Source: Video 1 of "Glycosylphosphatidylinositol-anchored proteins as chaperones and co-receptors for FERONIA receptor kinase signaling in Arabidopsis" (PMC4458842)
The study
The authors study FERONIA (FER), a plant cell-surface receptor kinase, and LLG1, a GPI-anchored protein made in seedlings. They use mutants, binding assays and imaging to ask how the two proteins are related in Arabidopsis cells.

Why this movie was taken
It is part of the bimolecular fluorescence complementation (BiFC) tests. One living, transiently transformed Arabidopsis protoplast expresses LLG1 and FERΔK (FER without its kinase domain), each fused to one half of the fluorescent protein Venus. Yellow fluorescence reports where the two halves come together. The cell also expresses ARF1(Q71L), a mutant reported to block traffic from the endoplasmic reticulum to the Golgi. Single panel, yellow channel only; the matching still figure is wide-field, so out-of-focus light is expected. The caption gives 89 images, played in about real time (the file has 90 frames); the exact interval is not stated. No clock, scale bar or labels are visible in the two frames seen.

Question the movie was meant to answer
Where in the cell is the yellow signal, what form does it take, and does it change over time?

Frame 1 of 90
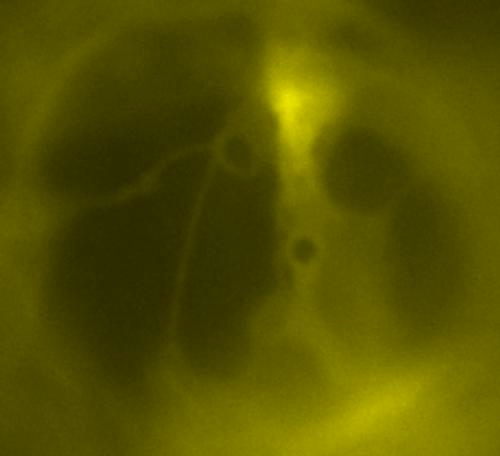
The protoplast is a wall-less plant cell whose cytoplasm lies as a thin layer around large vacuoles and as strands crossing them. FER normally enters the ER as it is made and travels through the Golgi to the plasma membrane; LLG1, being GPI-anchored, is expected to face the ER lumen and use the same route. Here ARF1(Q71L) should hold cargo before the Golgi, so the experiment probes whether LLG1 and FERΔK already come together early in secretion. Reassembled Venus is generally very stable, so its signal records where complexes are now and can outlast the original contact.

At the start, complemented Venus is already abundant, so pairing began before filming. It occupies the cytoplasm, strongest in a thick mass between vacuolar compartments and in part of the periphery, and it continues along two thin transvacuolar strands. The large dark areas are probably vacuole lumens, while the small dark bodies rimmed by signal could be small vacuoles or other organelles that exclude it. Signal is continuous rather than gathered in Golgi-like spots, which fits retention in the ER, although no ER marker confirms this. Out-of-focus light blurs any fine network and prevents ruling out some plasma-membrane signal. Whether these strands move cannot yet be judged.

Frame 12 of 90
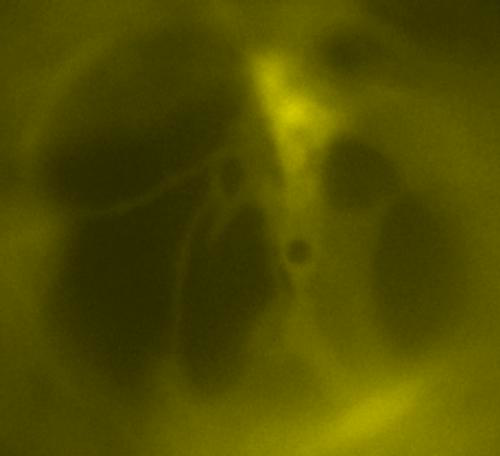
The living cytoplasm is being remodelled, and the complemented Venus moves with it. The strand running toward the periphery straightens from a wavy line into a smooth arc, while its partner bows near their junction. Beside the junction, the small signal-rimmed body narrows and a short spur appears next to it late in the interval, either a new branch or a fold coming into focus. The thick mass gradually stretches toward the cell edge as a wedge, and the neighbouring vacuolar compartments change outline. These shifts differ in direction, so simple drift of the cell cannot explain them all.

In plant cells, myosin XI motors pulling on actin usually drive such movement of ER and strands; that is probably the cause here, though neither is labelled. The mass's peak dims slightly, which spreading, focus or bleaching could explain, so it need not mean complexes are lost. Signal stays continuous, without clear Golgi-like spots, still consistent with a mobile ER.

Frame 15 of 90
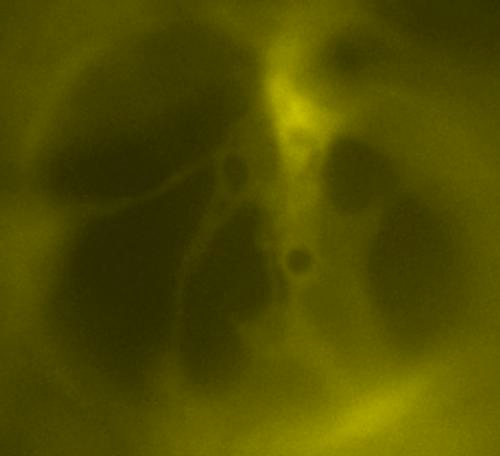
The transvacuolar strands are now merging. The spur beside the small rimmed body lengthens with a free tip alongside the neighbouring strand, meets it by frame 14, and by the end the two continue as one strand toward the periphery with only a narrow opening left near the junction. This favours a real branch over a passing focus change, although two strands crossing at different depths could look similar in wide-field. Plant ER tubules are known to extend with blunt ends, slide sideways and form three-way junctions, and their network tends toward a short total length (PMC5216105). The spur behaves like such a tubule, or a cytoplasmic strand carrying one, that extends and then zips to its neighbour, probably under membrane tension.

Elsewhere, the cytoplasm pushes a pointed corner into the adjacent vacuolar compartment, mainly in the last two frames, while the upper end of the thick mass shifts away from the large vacuole and dims.

Complemented Venus is carried through all this and still forms no clear Golgi-like spots. The changing pattern therefore reflects the moving compartment, probably the ER, and need not mean new LLG1–FERΔK pairing.

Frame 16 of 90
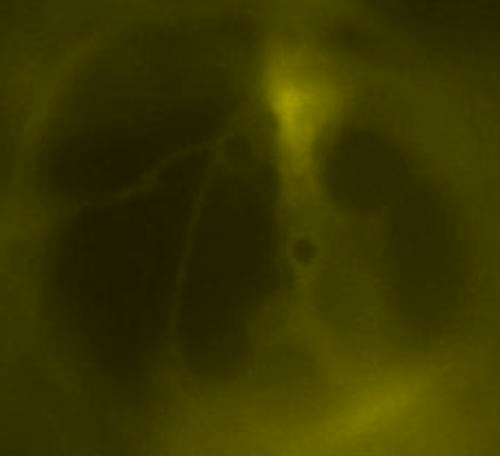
The protoplast shows no new state here, because this frame repeats the cell as it stood in frame 1 at about two-thirds of the brightness. The unforked strand, the wavy second strand with its small thickening, the rounder rimmed body and the position of the small round body all match the start of the movie and not frame 15. Once the brightness is scaled, the remaining difference from frame 1 is small and has no structure.

Living cytoplasm would hardly return every strand and vacuolar outline to an earlier place in a single step. An inserted still of the opening image is far more likely, and it would also explain why the file holds 90 frames when the caption gives 89 images. The fork has therefore not been shown to close, nor the cytoplasmic corner to withdraw. The lower brightness says nothing about loss of LLG1–FERΔK complexes.

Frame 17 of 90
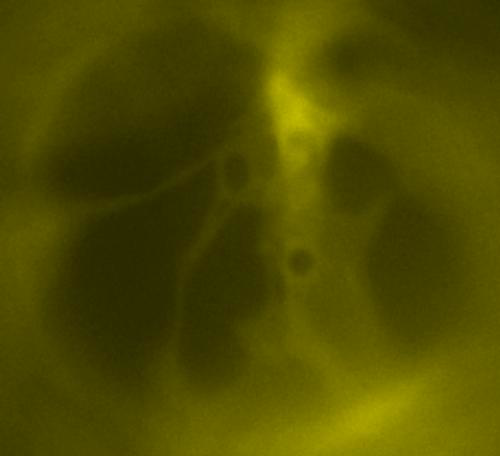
The strand network carries on directly from frame 15, with the spur and its neighbour now closing into one strand. The narrow opening below the small rimmed body is almost gone, and the merged strand runs thickly from the junction to a bend before thinning toward the periphery. The change from frame 15 is as small as a single ordinary step, and brightness is back on its gradual decline, so the cell did not undergo a burst of remodelling.

A thick upper part ending in a bend is what incomplete zippering leaves: two strands run together above the merging point, and the bend marks where one of them still pulls sideways. Membrane tension and actin–myosin pull probably drive this, although overlap in depth remains possible. The other strand is a smooth arc, the cytoplasmic corner still juts into the vacuolar compartment, and a bridge separates the two compartments opposite the thick mass.

Complemented Venus stays continuous through strands and thick mass, without clear Golgi-like spots.

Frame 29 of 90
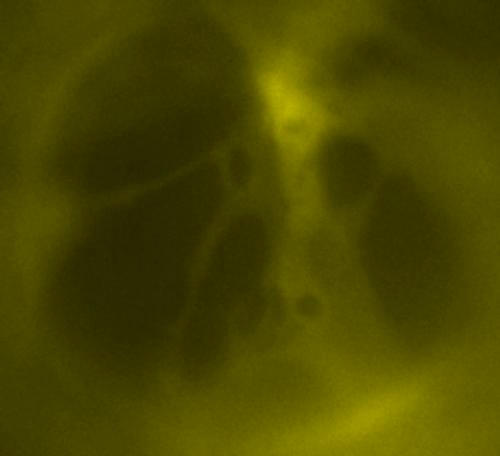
The cytoplasm keeps flowing between the vacuolar compartments, and different parts move independently. The small round body in the central cytoplasm travels away from the thick mass toward the cell edge, mostly after frame 20, covering about a tenth of the cell's width. The rounded compartment beside the thick mass narrows and hardly changes place, and the cell edge stays still, so cell drift cannot explain the body's journey. Actin–myosin transport or bulk streaming could carry it. Since it excludes complemented Venus, it is probably a small vacuole or another organelle.

The zippered strand gradually softens its bend into an arc, as expected if tension is pulling out the old merging point. The cytoplasmic corner is drawn out from about frame 21 into a thin flap, which lengthens and begins to curve round a small dark lobe, so cytoplasm and vacuole are folding into each other there, though a change in focal depth could add to the effect.

The thick mass tapers and leans toward the large vacuole, with a small signal-poor inclusion becoming clearer inside it. Venus remains continuous, with no clear Golgi-like spots: LLG1–FERΔK complexes still appear to ride in a mobile, probably ER, compartment.

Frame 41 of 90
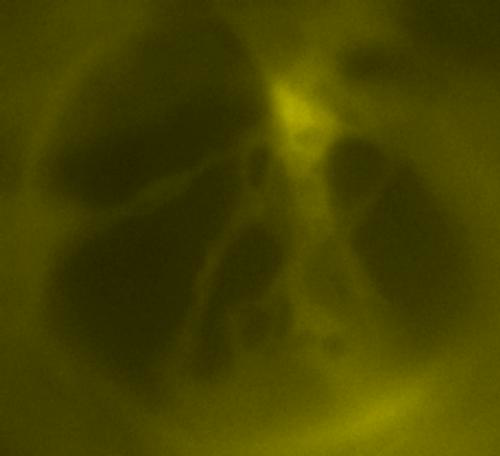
The protoplast is moving cytoplasm along more than one route. From about frame 30 a blunt finger rich in complemented Venus pushes out from the cell edge into the vacuolar compartment beside one strand. By frames 33–34 finger and strand form a fork, by frame 36 they have merged into a swelling on the strand, and the swelling then travels inward toward the junction. Zippering of the two arms could start this movement, with actin–myosin transport or flow carrying the material on. Meanwhile the small signal-poor body continues through the central cytoplasm toward the cell edge, about as far as in the previous interval, and loses contrast, probably leaving focus. Such separate traffic fits local transport better than passive drift, although the junction and thick mass also shift slightly together.

Opposite the thick mass, the cytoplasm between the larger vacuolar compartment and its rounded neighbour thins into an oblique partition, perhaps squeezed between them. The small lobes persist, and a curved partition now bounds them more clearly, supporting real vacuolar folding over a passing focus effect. The thick mass becomes more compact.

The travelling swelling is broad and continuous with its strand, unlike a discrete Golgi body, so LLG1–FERΔK complexes still seem to move with a probable ER compartment.

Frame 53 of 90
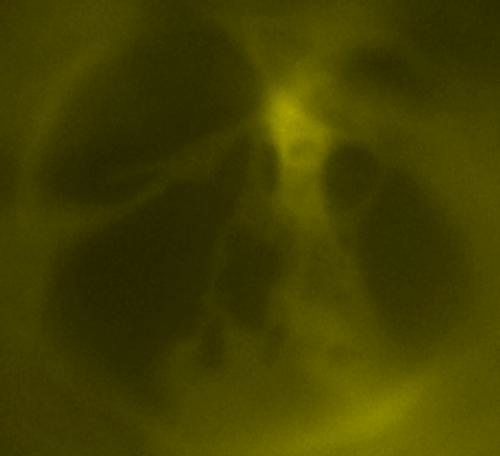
The strand that carried the swelling is now branching. As the swelling spreads along the strand's inner half, the strand bows and kinks. From about frame 47 a side arm splits off near the junction, is unmistakable at the kink by frame 48, and then extends with a free tip into the vacuolar compartment, roughly alongside its parent. A free tip suggests outgrowth more than simple unzipping of two strands anchored at both ends, and plant ER tubules commonly extend with such blunt ends (PMC5216105). ER with a little cytoplasm is probably being drawn out along actin, although a second strand rising into focus would look similar.

The other strand thins and fades, and cytoplasm fills the rounded lobe near its base, so those vacuolar folds were temporary. The rimmed body is squeezed into a slit against the thick mass, which gains a distinct, signal-rich column below it, probably by cytoplasmic inflow. The inclusion inside the mass now shows a clearer rim, as expected of an organelle that excludes complemented Venus.

The small travelling body has nearly stopped, so its transport was not continuous. Venus remains in strands and broad masses without clear Golgi-like spots, so LLG1–FERΔK complexes still appear to follow a remodelling, probable ER compartment.

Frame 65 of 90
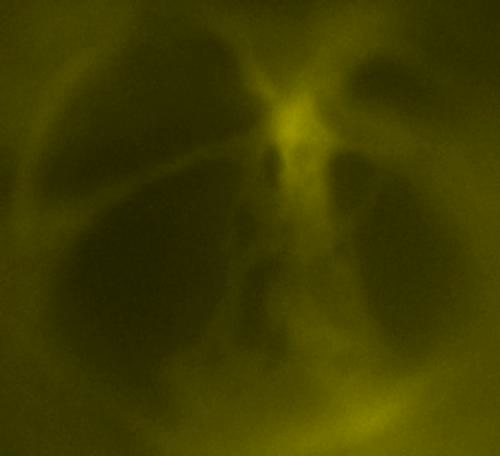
The side arm zips back into its parent strand, so the branching noted at frame 53 was short-lived. The two arms close into one thick band by about frame 56 and a single strand by frame 57, which then thins and smooths into an even arc while the vacuolar compartment beneath it rounds up. Fast merging followed by slower smoothing fits membrane tension shortening the strand after zippering, although a second strand leaving focus could contribute.

The other strand moves in toward the central cytoplasm, and the compartment between them narrows. From about frame 60 cytoplasm crosses it, and by frame 62 a small upper pocket is separated from the rest in this plane. The two may still connect above or below focus.

The signal-rich column below the thick mass lengthens and brightens relative to its surroundings, so cytoplasm is probably flowing into it. Strands diverging from the mass's opposite end become clearer, marking it as a hub of the network. Its inclusion remains visible, while the small travelling body and basal lobes fade, through movement or defocus.

Complemented Venus is still continuous without clear Golgi-like spots: LLG1–FERΔK complexes are redistributed with a probable ER compartment.

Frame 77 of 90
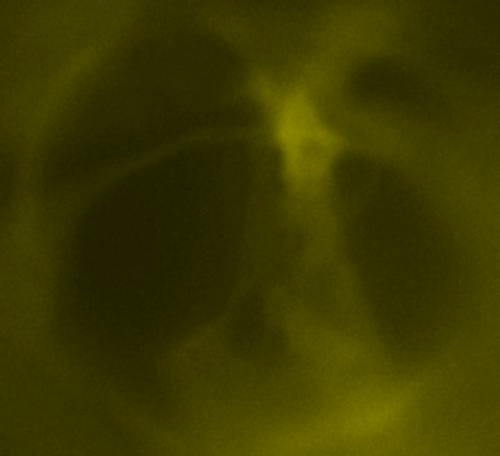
The vacuolar spaces around the hub are being reshaped, and the cytoplasm between them is redistributed. The signal-rich column below the thick mass fades slightly from about frame 69, while the mass becomes compact and angular, with a corner drawn out toward the rounded vacuolar compartment. The mass does not gain signal as the column weakens, so material may have spread or left focus and need not have flowed back into it. Tension from the attached strands, probably with actin–myosin pull, could shape the corners. The inclusion stays visible inside.

The compartment beneath the long strand presses outward as the strand thins and arches. The small pocket cut off from the central compartment slides up to the slit beside the mass and disappears by about frame 75. The central compartment retreats from the hub into a rounded basal pocket, and cytoplasm fills the space between. The slit persists as a narrower notch. On the opposite side, the rounded compartment shrinks to little more than half its area in this plane, with its thin oblique partition still in place. It could be drawing back out of the plane or passing contents to a connected lobe.

Complemented Venus still follows strands and broad cytoplasm without clear Golgi-like spots, consistent with LLG1–FERΔK held in a mobile ER.

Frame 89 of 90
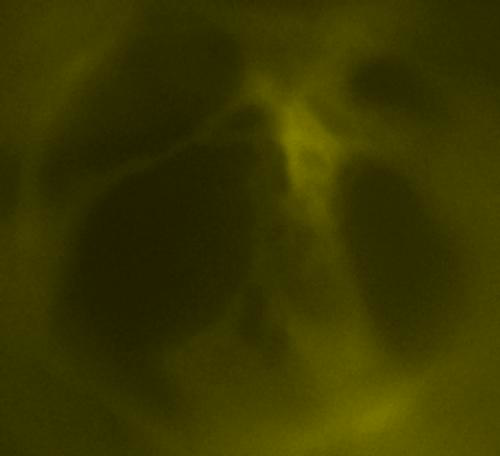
The long strand is changing where it joins the hub. By about frame 80 a short arm grows from the hub's far corner, and over the next few frames it arches across to meet the strand, enclosing a small pocket of vacuole. The new arm then becomes the main link while the original attachment thins to a faint trace. Sliding of the strand base along actin, with membrane tension favouring the straighter route, could produce this handover, though a second strand coming into focus could mimic it.

Opposite the hub, the rounded vacuolar compartment goes on shrinking, and by about frame 88 neither it nor the oblique partition can be seen, leaving one large lobe. Fusion is possible, but so is a fold of one continuous vacuole sliding out of the plane. The gradual shrinkage beforehand suits the second reading at least as well.

The thick mass narrows, dims a little and sends a tapering, signal-rich tail along the neighbouring vacuolar compartment, probably by outflow of cytoplasm. Its inclusion stays rimmed, and the small central compartment is squeezed towards a slit.

Across the movie, complemented Venus stays continuous in strands and broad cytoplasm, without clear Golgi-like spots. Its arrangement keeps changing, consistent with LLG1–FERΔK complexes in a mobile ER, though without an ER marker this remains an inference.

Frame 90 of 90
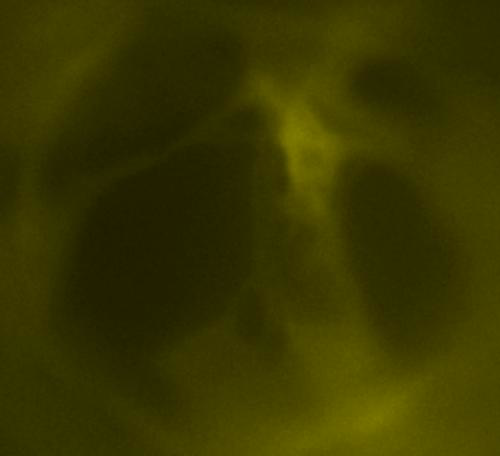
The cytoplasm barely rearranges in this last step, and the strand handover described at frame 89 holds: the newer arm still links the long strand to the hub, while the old attachment remains only a faint trace beneath the small vacuolar pocket. The thick mass keeps its shape, although its tail looks shorter and blunter and the inclusion's rim softer. With one frame to judge by, slight cytoplasmic flow and a small focus shift are equally likely, so neither counts as an event.

The movie ends with complemented Venus still filling strands, hub and peripheral cytoplasm, with no clear Golgi-like spots. Its distribution has kept changing as strands zippered, branched and exchanged attachments, which fits LLG1–FERΔK complexes carried in a mobile ER, probably by actin–myosin. ARF1(Q71L) retention would explain this pattern, but without an ER marker or a cell lacking ARF1(Q71L) for comparison, this movie alone cannot prove the compartment or the block.

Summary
The protoplast's cytoplasm forms a peripheral layer, a thick hub and thin strands around its vacuole. Complemented Venus, marking paired LLG1–FERΔK, is present from frame 1, so the movie shows where complexes are carried, not when they first form. A spur grows beside the junction and merges with a strand (frames 10–17). Frame 16 is almost certainly an inserted, dimmed copy of frame 1, which fits 90 frames for 89 captioned images, and I exclude it. A small signal-excluding body travels from the central cytoplasm toward the cell edge, mostly in frames 20–41, then nearly stops. A signal-rich finger merges with a strand (frames 30–36) and its swelling moves inward. That strand grows a free-tipped arm from frame 47 and is single again by frame 57. The central vacuolar compartment is pinched by frame 62 and withdraws from the hub by frame 77. A rounded compartment shrinks steadily and is gone from the plane by frame 88, while the long strand changes its attachment. Actin–myosin pull and membrane tension probably drive this. Mean brightness falls smoothly by about a third in all parts of the field, as expected from bleaching. Frame numbers stand in for times because the interval is unstated.

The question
The movie answers partly. Complemented Venus lies in the hub, transvacuolar strands and peripheral cytoplasm, and is excluded from vacuole-like spaces (frames 1, 41, 65, 90). It is continuous and broad, without persistent Golgi-like spots, although faint ones could be lost in the blur. Its arrangement changes clearly: compare frame 1 with 41, 65 and 90. These changes follow cytoplasmic movement and do not show pairing or loss of complexes. The pattern fits mobile ER, as expected if ARF1(Q71L) holds both proteins early in secretion. The study's companion movie of the same pair with ARF1(Q71L) supports this: there Venus outlines a network whose free-ended tubules extend, bend and join, much like the spur and side arm here. However, wide-field blur hides any fine network in this cell and cannot exclude some plasma-membrane signal. ARF1(Q71L) can also disturb several trafficking routes (PMC6264874). Without an ER marker or a cell lacking ARF1(Q71L), neither compartment nor block is proven.

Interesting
1. The strands grow free-tipped arms, zipper and exchange attachments (frames 10–17, 30–36, 47–57, 80–90). Plant ER tubules do the same (PMC5216105), so some of these may be ER tubules and not whole cytoplasmic strands. Remodelling is fairly certain, its mechanism is not. Image actin, ER and tonoplast in fast confocal stacks, with and without latrunculin B or myosin inhibition.

2. The hub stays signal-rich around a small signal-poor inclusion, seen in frames 41 and 90. It could be thick cytoplasm, ER near the nucleus, or ER accumulation caused by retained cargo or overexpression. Confidence in persistence is high, in cause low. Add ER and nuclear markers, and compare hubs with and without ARF1(Q71L) at matched expression.

3. The rounded vacuolar compartment opposite the hub shrinks through frames 65–85, and its partition is lost by frame 88. It may have fused with its neighbour, or been a lobe of one vacuole sliding out of focus; in tobacco cells, apparently separate cavities proved to be one continuous vacuole in three dimensions (PMC1190192). Confidence in fusion is low. Follow a tonoplast marker in three dimensions and photobleach a lumenal dye in one lobe to test continuity.

